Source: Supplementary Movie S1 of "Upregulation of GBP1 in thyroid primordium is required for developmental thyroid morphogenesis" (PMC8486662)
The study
The authors look for new genes behind congenital hypothyroidism in patients, and test one candidate, GBP1, in a human thyroid cancer cell line and in zebrafish embryos, where they knock down gbp1 with a morpholino and examine the developing thyroid.

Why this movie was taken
It is the wild-type control of a pair of live time-lapse movies; Movie S2 shows the gbp1 knockdown. It films the thyroid primordium of a living zebrafish embryo. The red signal marks thyroid cells, most likely from the Tg(tg:mCherry) line (thyroglobulin promoter driving mCherry) used elsewhere in the study; the line is not named for this movie. Single panel, one colour. Stills from the two movies are given as 88 to 92.5 hours after fertilization, and related measurements cover 88 to 94 hours; the exact start, end and frame interval of the file are not stated. No clock, scale bar or orientation label is visible in the two frames seen.

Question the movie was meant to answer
How do the shape and arrangement of the thyroid cells change over several hours in a normal embryo, if at all?

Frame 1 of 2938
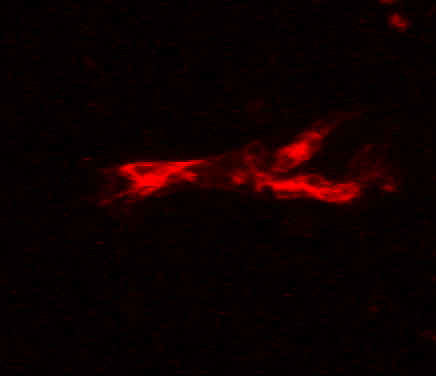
The thyroid cells here form a stretched, loosely joined strand rather than a compact ball. In zebrafish, thyroid precursors bud from the ventral pharyngeal endoderm, settle in the midline near the cardiac outflow tract, and then spread along the hypobranchial arteries and ventral aorta (PMC8091578) while organising into follicles. Each follicle is a polarised epithelium around a lumen, where thyroglobulin is stored and iodinated to make thyroid hormone. The signal, probably mCherry driven by the thyroglobulin promoter, therefore marks cells that have already switched on their differentiated program, and in other work thyroxine appears by about 72 hours (PMC11009301).

Two strongly labelled groups lie along one axis, joined by a much fainter stretch whose cells may express less reporter or lie out of focus. One group forks into two arms. This resembles the inverted Y that other work describes at 72 hours along the paired hypobranchial arteries, before the gland slims to a column by 96 hours (PMC8091578); no vessel is labelled here, so the match is a guess. The outer ends taper into thin extensions, suggesting elongated cells or protrusions rather than closed follicles. Small dark pockets could be lumens, unlabelled cell interiors or gaps between cells.

The movie asks whether these normal cells hold this arrangement or keep changing shape and contacts over hours, giving the baseline for judging gbp1 knockdown. One frame cannot yet show movement.

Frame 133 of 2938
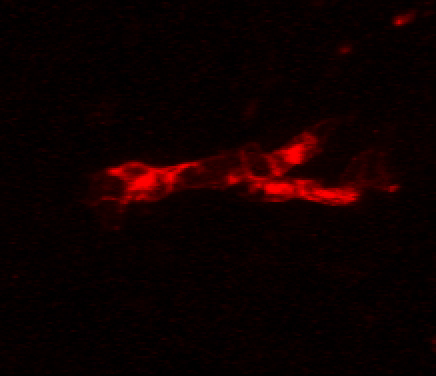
The thyroid cells are remodelling locally while the strand as a whole keeps its layout: two strongly labelled groups, the faint bridge and the forked end all persist. At the unforked end, the cells bordering a flattened dark pocket gradually bow outward, so the pocket becomes rounder, while faint, thin extensions reach further from the outer edge. At the fork, weakly labelled borders come to outline a dark, roughly oval space, and the base of the upper arm now appears to touch its rim.

This stepwise change across successive frames suggests cells shifting their contacts and spreading thin processes, probably through actin-driven shape change. The rounded spaces could be follicle lumens opening as cells polarise and secrete inward, but unlabelled cells or a vessel enclosed by thyroid cells would look similar. A slow focus drift could also reveal different cell borders, so lumen growth is not established. The bridge, now showing faint cell-like outlines, is more likely dim thyroid tissue than empty space.

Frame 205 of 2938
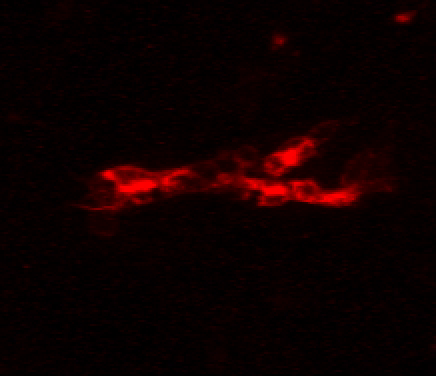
The thyroid cells keep rearranging their contacts within a strand whose overall layout holds. The upper arm of the fork draws away from the oval space it had seemed to touch, and its base rounds up around a small dark centre. That large space gives way to smaller, faintly outlined compartments along the bridge, which weakens the idea of a steadily opening lumen there. The bridge is therefore probably a row of dim thyroid cells. Each outline could be a cell with an unlabelled interior or a small follicle, and a shift in focal plane could contribute.

In the lower arm, labelled cells come to border a clearer dark pocket. At the unforked end, a thin process reaches outward and a faint rounded outline becomes distinct beside it, consistent with continued protrusion.

Away from the strand, a small labelled body barely moves at first, then travels increasingly fast. It is possibly a migrating macrophage carrying fluorescent material, but its identity is unknown. Whole-sample drift cannot explain this, because the thyroid stays put.

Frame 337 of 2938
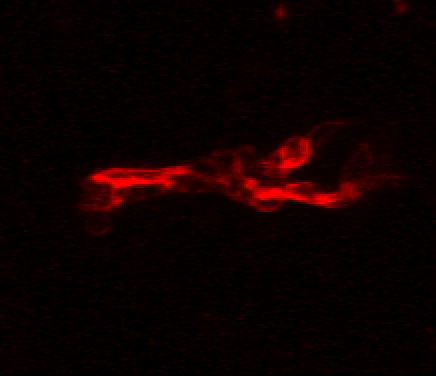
The thyroid cells keep changing shape within a strand that neither breaks nor shifts as a whole. At the unforked end, the thick group draws out into a flatter band of near-parallel bright lines, and the pocket that had earlier rounded narrows to a slim slit between them. That argues against a steadily expanding lumen there; cells stretching along the strand, or a change of focal plane, fit better. The thin outward process stays out for most of the interval and only becomes faint at its end, and the faint rounded cell beside it keeps its outline, so both look like real cell edges rather than brief flickers.

At the fork, the rounded base of the upper arm loosens, while its outer part opens into a ring around a dark centre. The lower arm loses a pocket, but a curved cell border bulges from its underside and persists. Such rings could be small follicles or single cells with unlabelled interiors. The dim bridge compartments reshape but remain joined.

One small body beyond the thyroid pauses, advances, then pauses again, supporting a crawling cell of unknown type.

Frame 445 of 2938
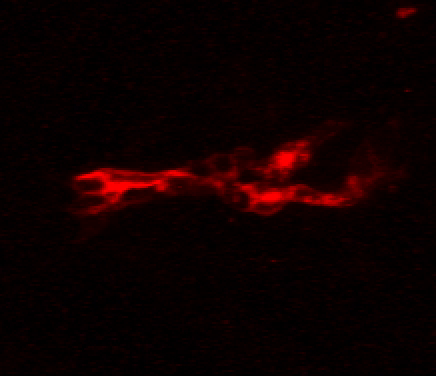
One thyroid cell at the unforked end probably divides while the bridge holds the strand together. A dim cell clasped by brighter neighbours rounds up and its rim sharpens; then its interior brightens and a thin labelled wall appears across it, leaving two dark compartments side by side across the strand, open at their outer edges between labelled prongs. Rounding, brief filling and a new partition are what mitosis and cytokinesis would give, and other work finds that thyroid cells double in number between 55 and 120 hours (PMC8213386). Without a nuclear label, two overlapping cells sliding apart, or a small focus shift, could look similar. Beside it, the faint rounded outline becomes a diffuse, tapering extension, consistent with a cell spreading.

In the upper arm, strong signal fills the dark-centred ring, so this was not a steadily enlarging lumen. Near the fork, bridge outlines round up and a dark compartment grows clearer against the lower arm. Its persistence through several frames favours a real cell or small follicle, though which is unresolved. The curved border below that arm also persists.

Beyond the thyroid, one mobile body disappears from view, and I cannot trace it to the pair later seen near the remaining one's position.

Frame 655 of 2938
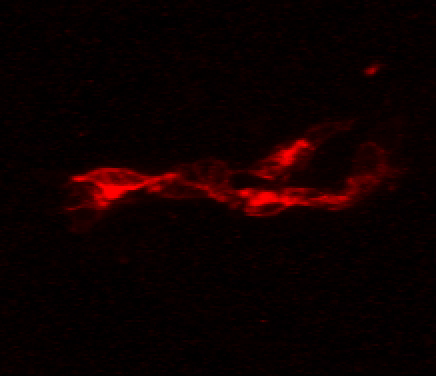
The thyroid cells extend and retract processes while the strand keeps its connections, so this looks like reversible shape change rather than migration of the whole primordium. At the unforked end, the two compartments produced by the probable division persist for much of the interval, tilting outward with the labelled wall still between them, which favours two cells over a momentary focus effect. Below them, the tapering extension lengthens at first, then shortens and rounds up into a faint outline, so that cell's spread was temporary. The upper border bows outward around a lens-shaped pocket.

In the upper arm, the compact bright mass stretches along the arm, and its faint outer sleeve persists and reaches slightly further. The rounded bridge outlines flatten about midway through. At nearly the same time, diffuse signal at the lower arm's outer end resolves into a loop that persists. The loop could be a spread cell or a small follicle, and a modest focus shift could contribute to both changes.

The mobile body approaches the thyroid in a burst, then nearly stalls, again consistent with stop-and-go crawling.

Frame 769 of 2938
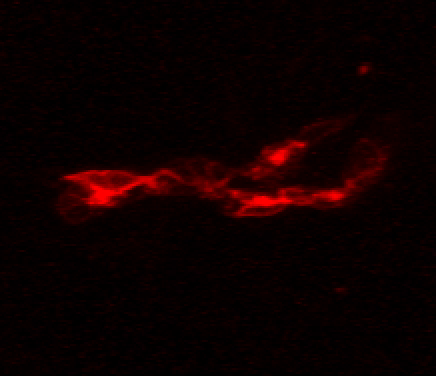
The thyroid cells keep their connections while rounding and stretching locally. At the unforked end, the fading prong and faint lower outline gradually give way to a closed, rounded ring with a dark interior, while the lens-shaped pocket above persists. The ring could be a cell that has withdrawn its spread edge and rounded up, or a small follicle; an unlabelled interior does not prove a lumen.

In the upper arm, the stretched signal gathers into a compact core as the base first broadens and frays, then narrows again. The outer sleeve persists, so the arm as a whole does not retract. The loop beneath the lower arm flattens and lengthens toward the fork, consistent with a cell border stretching, while the outer loop holds its shape.

The strand and the mobile body shift slightly together, probably through sample drift. Relative to the thyroid, the body has therefore essentially stalled, extending its earlier pause.

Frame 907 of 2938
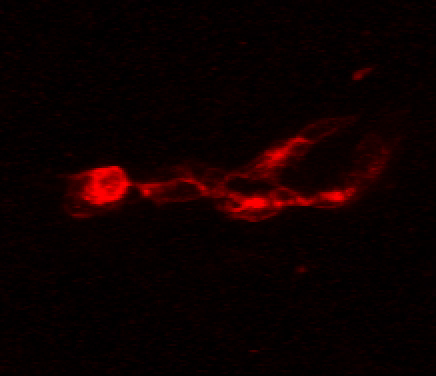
One thyroid cell at the unforked end abruptly rounds up, probably to enter mitosis. Its wedge, at first broadly continuous with the bridge, keeps its shape through most of the interval, then within about four successive images shortens by roughly a third into a compact ball with a strong rim and dimmer interior. The lens-shaped pocket seen earlier is this cell's dim interior, which rounds up with it, so it was not a follicle lumen. The junction to the bridge narrows to a thread, barely visible at the end. Because the rest of the strand changes little in that step, local contraction of the cell cortex, probably by actomyosin, fits better than a focus shift. No division is seen yet, so temporary rounding without division is possible. The faint ring beside the ball loses its clear outline and was no stable follicle either.

The bridge cells remain, with one elongated outline clearer. At the fork, labelled borders enclose a dark space that persists, while the lower arm's outer loop blurs.

Beyond the thyroid, the stalled body elongates with little net movement, while a fainter one travels steadily, supporting independent cell motility.

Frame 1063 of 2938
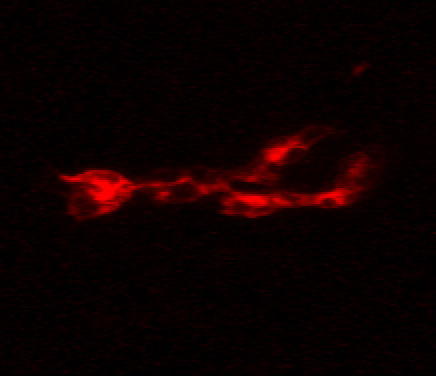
The rounded thyroid cell at the unforked end appears to divide, and its two products then spread. The ball first becomes two rounded compartments stacked across the strand, each with its own dim centre and a strong labelled wall between them. They stay distinct over several images while the upper one flattens into a lens and the lower one tapers toward the bridge. This makes the earlier contraction most likely mitotic rounding, and the division, like the earlier probable one at this end, adds cells across the strand rather than along it. Without a nuclear label, a hidden neighbour coming into view remains a less likely alternative. Late on, a pointed process sharpens at the outer edge and the thread to the bridge becomes more continuous, so that contact was thinned rather than lost.

In the bridge, an elongated outline shortens into a smaller, rounder compartment. The dark space at the fork quickly flattens to a slit and persists, arguing against steady lumen expansion.

Both arms shorten at their outer ends, the lower mostly early and the upper more gradually. The stalled body beyond them stays put, so retraction fits better than sample drift, though tips leaving focus could contribute. A small ring appears late at the lower arm's bend, but cell and follicle remain indistinguishable.

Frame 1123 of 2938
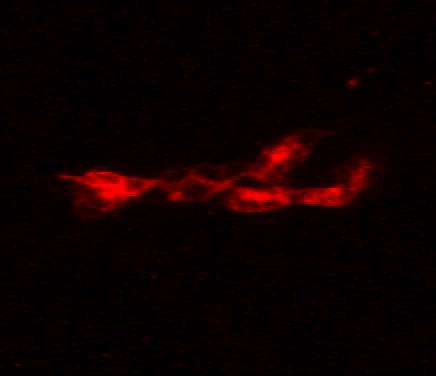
The thyroid cells keep redistributing within an intact strand, now mainly by filling and broadening the arms. In the lower arm, the ring at the bend closes early, so it was too brief to support a stable follicle. The arm's diffuse outer end gradually sharpens into a narrower band. Near the fork, labelled tissue gathers into a smooth-edged oval behind a narrower neck, probably as cells tighten their contacts. The upper arm's core broadens over the pocket beside it, although changing depth could contribute.

At the unforked end, the fan's lower edge fades while its taper thickens along the bridge, strengthening that junction. The rounded bridge compartment opens late into angular, crossing borders, consistent with cells being stretched or exchanging contacts. The slit at the fork persists.

The stalled body resolves into two, either a separation or two overlapping cells coming apart. The pair shifts toward the thyroid, then partly back together, so surrounding tissue motion, rather than crawling alone, may carry them.

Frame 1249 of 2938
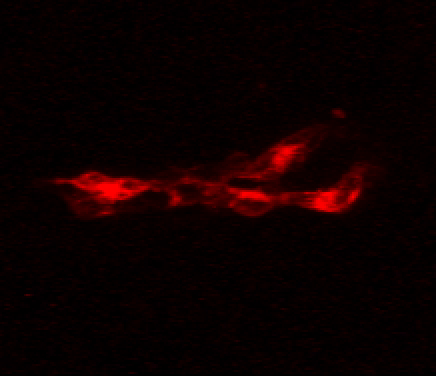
The thyroid cells sharpen their borders within the strand, most clearly in the lower arm. The oval near the fork resolves into a strong upper band and a thin curved rim around a darker interior, while its neck slims. Later, signal concentrates at the bend beside a looped outer border. Cells drawing together and stretching would fit, but a depth change could also expose their rims, so these need not be new lumens.

In the upper arm, a small ring at the base appears midway, then fills and disappears, too brief to indicate a stable follicle. The base and outer sleeve lengthen around a persistent core. The bridge's crossing borders give way to rounder compartments, and a gap opens beneath the taper without breaking the strand. At the unforked end, the outward process extends further late on.

The brighter mobile body approaches the upper arm's tip in a burst, pauses, then advances again. The fainter one lags and their separation widens, so shared tissue motion alone cannot explain their movement.

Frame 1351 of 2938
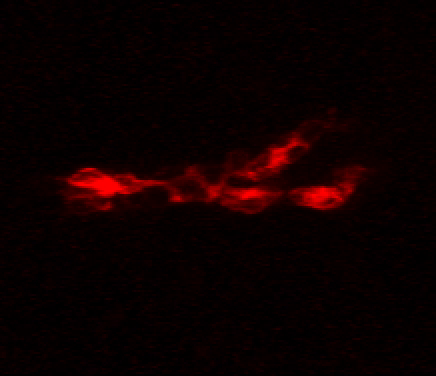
The thyroid cells of the lower arm draw apart into two rounded groups, thinning the contact between them more than at any earlier point in that arm. The neck narrows gradually, and by the end only a very faint signal crosses it. The outer cells gather into a compact oval with a small dark pocket, while the loop at the bend loses its clear outline. Cell contraction and rounding could stretch the contact this way. A thin process out of focus may still join them, so separation is not established.

In the upper arm, the compact core stretches along the arm, and late on its outer end borders a dark pocket. A faint rounded outline at its base persists, favouring a real cell or small follicle there. The bridge's crossing borders converge into a stronger junction near the fork, and the slit remains.

At the unforked end, the outward process shortens, again showing reversible protrusion. The brighter mobile body stalls beside the upper arm's faint tip and dims, perhaps leaving focus; contact is uncertain.

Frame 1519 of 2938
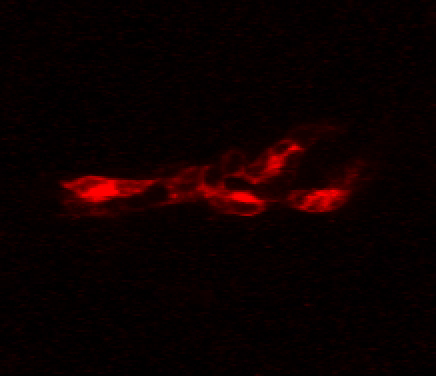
The thyroid cells keep a physical link across the lower arm: late on, a thin labelled thread spans its stretched neck, so the earlier narrowing was probably drawn-out contact rather than separation. Inward of the neck, the curved rim and its dark interior persist, then sharpen in the last step. This endurance favours a real cell or small follicle, though not a proven lumen. The outer group's pocket fills early, and the group later becomes streaked.

The faint outline at the upper arm's base grows clearer early and stays, strengthening the case for a real cell or follicle there. The fork's slit widens slightly and gains a cleaner border. In the bridge, the large compartment breaks into a finer mesh early, probably as cells shift contacts.

At the unforked end, the taper thickens into a straighter band while the lower outline fades. Several borders sharpen together at the end, so a small focus change may contribute. The mobile body is no longer identifiable, so its contact with the thyroid remains unresolved.

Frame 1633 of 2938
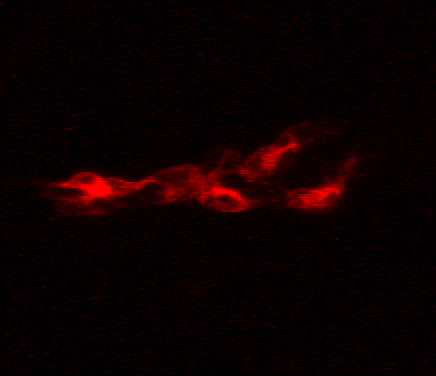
The thyroid cells of the inner lower arm draw in and round up, pulling away from the outer group, which barely moves. The long curved rim becomes a compact, thick-walled ring nearer the bridge, and its dark interior survives the change. That persistence strengthens the case for a real cell or small follicle, though an unlabelled nucleus would look similar. The gap widens as the thread across it fades, becomes clear midway, then thins to a stub and faint specks. This suggests a contact under tension, but breakage is not established because a thread this fine easily leaves focus.

The outer group's diffuse end sharpens late into a narrow process, probably by local protrusion. At the unforked end, labelled borders push outward early and spread into prongs around a notch, with a small ring above; both persist. In the bridge, the gap beneath the taper shrinks as cells gather into a rounded dome, so the tissue closes up there while thinning in the lower arm.

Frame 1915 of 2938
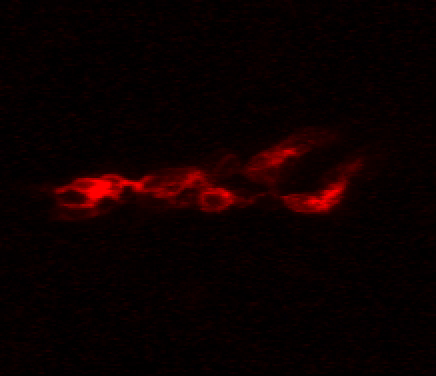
The thyroid cells of the inner lower arm stretch and then round up without losing their dark interior. Their ring first flattens obliquely, reopens midway as a triangle tapering toward the outer group, and ends as a nearly circular, even rim. This long persistence further supports a real cell or small follicle, but the size changes little, so rounding explains it better than lumen swelling. A fine thread again spans the gap to the outer group from midway on, making permanent breakage of that contact unlikely.

Late on, the base of the upper arm sends a faint, broad extension down toward that thread and appears to meet it. The arms may be forming a new contact, although overlap in depth would look similar.

At the unforked end, the small upper ring is lost early, and the notch later becomes a larger pocket with a strong rim, probably as neighbouring borders close around it. The bridge's dome gives way to angular borders, continuing its reversible reshaping.

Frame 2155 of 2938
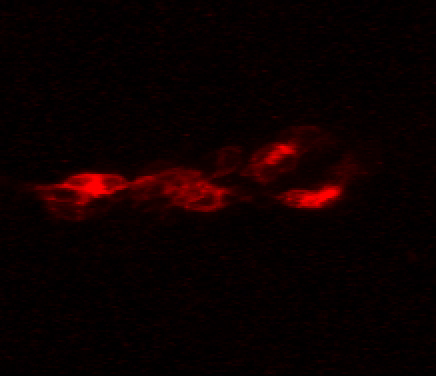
The bridge cells gather against the rounded ring of the inner lower arm, so the tissue compacts beside the fork while its links to the arms stay thin. First, an oblique bright border in the bridge bends into a second, dark-centred ring beside the original one. Then their borders press together into a mesh, in which the older dark interior survives but the new ring does not. Cells tightening their contacts would fit, though overlap in depth could look similar.

The upper arm's downward extension thins to a fine line, then disappears as the base rounds off, so the possible new contact between the arms did not last. Next to it, the faint outline sharpens into a small oval that persists, strengthening the case for a real cell or follicle. The outer lower group condenses as its tip process fades, and only specks remain across the gap.

At the unforked end, the large pocket loses its strong rim while a thin process extends outward midway and is still out at the end. This spreading lasts longer than most earlier protrusions here and carries the strand's outer edge away from the bridge, which fits cell spreading rather than lumen growth.

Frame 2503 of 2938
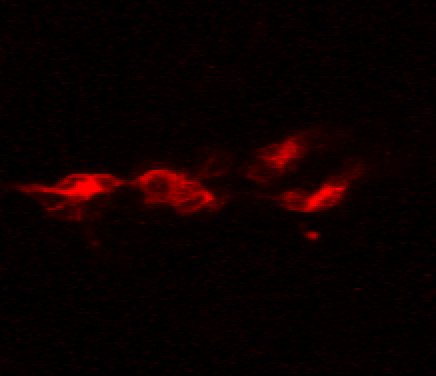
The bridge cells draw together from a loose mesh into a compact, thick-walled ring beside the older ring of the inner lower arm. The change is gradual: their dark interior becomes distinct midway, two adjoining rings stand out late, and the newer one then sharpens while the older flattens obliquely. Cells tightening around a small follicle lumen would look like this, but so would one cell rounding around an unlabelled nucleus, as before mitosis. Only a thin neck now links them to the unforked end, where the tissue beneath has thinned.

At that end, the outward process lengthens further around midway and stays extended, outlasting earlier ones. A second, fainter process grows downward, ending in a small tip, consistent with active protrusion.

The outer lower group stretches obliquely as its tip process returns. The small oval by the upper arm turns boxy, with a labelled wall on one side, then rounds and ends as a clear leaf-shaped outline; it changes shape without disappearing, which favours a real cell or follicle there. Late on, a faint trace appears just under the outer lower group, followed at the end by a bright body close by; a migrating cell passing the group or a shed fragment is possible.

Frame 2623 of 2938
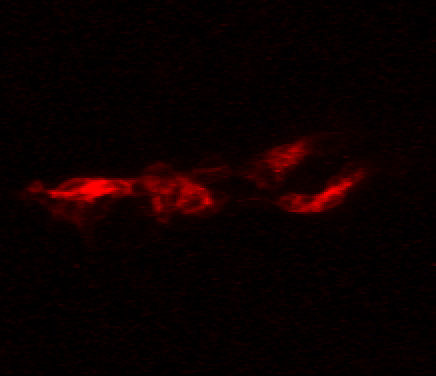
The thick-walled ring in the bridge probably marks another dividing thyroid cell. Its dark interior fills in within one image, and in the next a bright wall lies across it, separating an upper dome from a smaller lower compartment with its own dark centre. The wall stays for several images, then the compartments become irregular. This repeats the order seen twice at the unforked end, so mitotic rounding now explains the ring better than a follicle lumen, which should have lasted. Cells repacking in depth could still mimic it. The older ring beside it rounds up midway and then blurs, but its outer border persists and it does not split.

Meanwhile the thin neck thickens, and the wedge at the unforked end lengthens to meet the bridge broadly, probably as cells spread along their shared contact. The long outward process shortens to a small knob, so it was reversible. The downward one loses its distinct tip but stays out as a broader spike. The small oval by the upper arm flattens.

The outer lower group stretches into a continuous curved band. Below it, the bright body resolves into two, which move away from the thyroid and soon fade; they could be motile cells or fragments leaving focus.

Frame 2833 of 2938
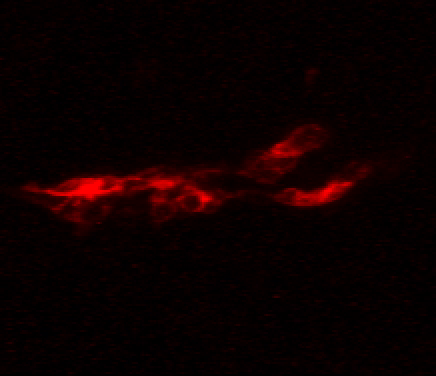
The thyroid cells of the upper arm reorganise into compartments meeting at a bright waist. The arm first stretches, its diffuse tip turns blunt, and then quickly a smooth, rounded rim encloses a dimmer outer interior. The rim is seen in only the last few distinct images, because the final stretch of the film repeats one image, so its stability is not established. Two cells or small follicles sharing a border would look like this, with signal strongest where they overlap or press together; a depth change could also expose the rim.

The older ring of the inner lower arm regains a clear dark interior early and keeps it, so its blurring was temporary and it remains the best candidate for a follicle, although a single cell is not excluded. A tapered process from it reaches toward the outer lower group, consistent with their contact persisting.

In the bridge, the dome flattens into a band continuous with the unforked end, strengthening that link above small compartments. The knob there sharpens into a point again, and the broad downward spike stays out. Two small bodies are visible again below the thyroid and travel on until they leave the field, and a faint one appears at the end above the upper arm; their identities remain unknown.

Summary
Zebrafish thyroid cells, descended from pharyngeal endoderm, spread along the pharyngeal vessels while building follicles. Here the reporter, probably thyroglobulin-driven mCherry, shows already differentiated cells still remodelling and probably dividing. The file holds 188 distinct images, the last reached by frame 2791 and then repeated. If it spans the stills' 88–92.5 hours, that is about one image per 1.4 minutes, but the interval is not stated.

The strand keeps its two-ended, forked layout, while its cells repeatedly stretch, round up and extend processes. Three times a compartment rounds up and is then crossed by a new labelled wall: at the unforked end (frames 396–446 and 851–926) and in the bridge (2501–2546). These look like cell divisions. In the lower arm, cells separate into two groups from 1249 to 1633, linked intermittently by a thin thread. The inner group rounds into a ring (1915) and ends packed against the bridge (2833). The strand lengthens by roughly one sixth overall: the unforked end advances while the arms' outer ends draw in. Actomyosin contraction and actin-based protrusion probably drive these changes.

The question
The normal thyroid cells do change shape and arrangement over the movie, while the overall strand persists. Many protrusions are reversible. Lasting rearrangement is clear in the lower arm: a nearly continuous band in frame 1 has become two separated groups by 1915 and remains so at 2833. The unforked end also finishes further out. In other work the gland changes from an inverted Y at 72 hours to a slim column at 96 hours (PMC8091578), and this elongation would fit that change.

The movie answers the question partly. Arrangement at tissue level is well shown, but most cells cannot be counted or tracked, lumens cannot be confirmed, focus changes may mimic some events, and rates need the missing interval. One embryo cannot show the normal range or the effect of gbp1.

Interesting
1. Rounding followed by a new wall suggests that differentiated thyroid cells divide within the strand, with daughters placed across it rather than along it. Thyroid cells double in number between 55 and 120 hours (PMC8213386), so divisions are expected. Confidence is fairly high for 851–926 and moderate for the other two. If right, elongation comes from cell spreading and relocation rather than oriented division. A histone reporter with a membrane label would test this.

2. Inner lower-arm cells leave their neighbours and join the bridge (1249–2833), moving about one fifth of the strand's starting length while the outer group hardly moves. Thyroid cells may exchange partners along the strand, with the thread a stretched contact. I am fairly confident of the relocation, less so of the thread. Nuclear and membrane labels in three dimensions, plus laser cutting of the thread, would test this.

3. One dark-centred ring endures from about 1633 with brief blurring and never splits, while most other rings disappear. It could be an early follicle among cells that only round up temporarily; confidence is low to moderate. Polarity and junction markers (aPKC, ZO-1), thyroglobulin or thyroxine staining, and a nuclear label would separate a lumen from a nucleus.

4. Small labelled bodies move in bursts and pauses near the thyroid (205–1351). Similar bodies lie near the knockdown thyroid in Movie S2, so they are not special to the normal embryo. Macrophages and neutrophils surround the zebrafish thyroid and promote thyroid cell migration (PMC10700497), so myeloid cells carrying label or autofluorescence are plausible. Independent movement is fairly secure, identity is not. A macrophage reporter such as mpeg1 and a reporter-negative sibling would distinguish them.

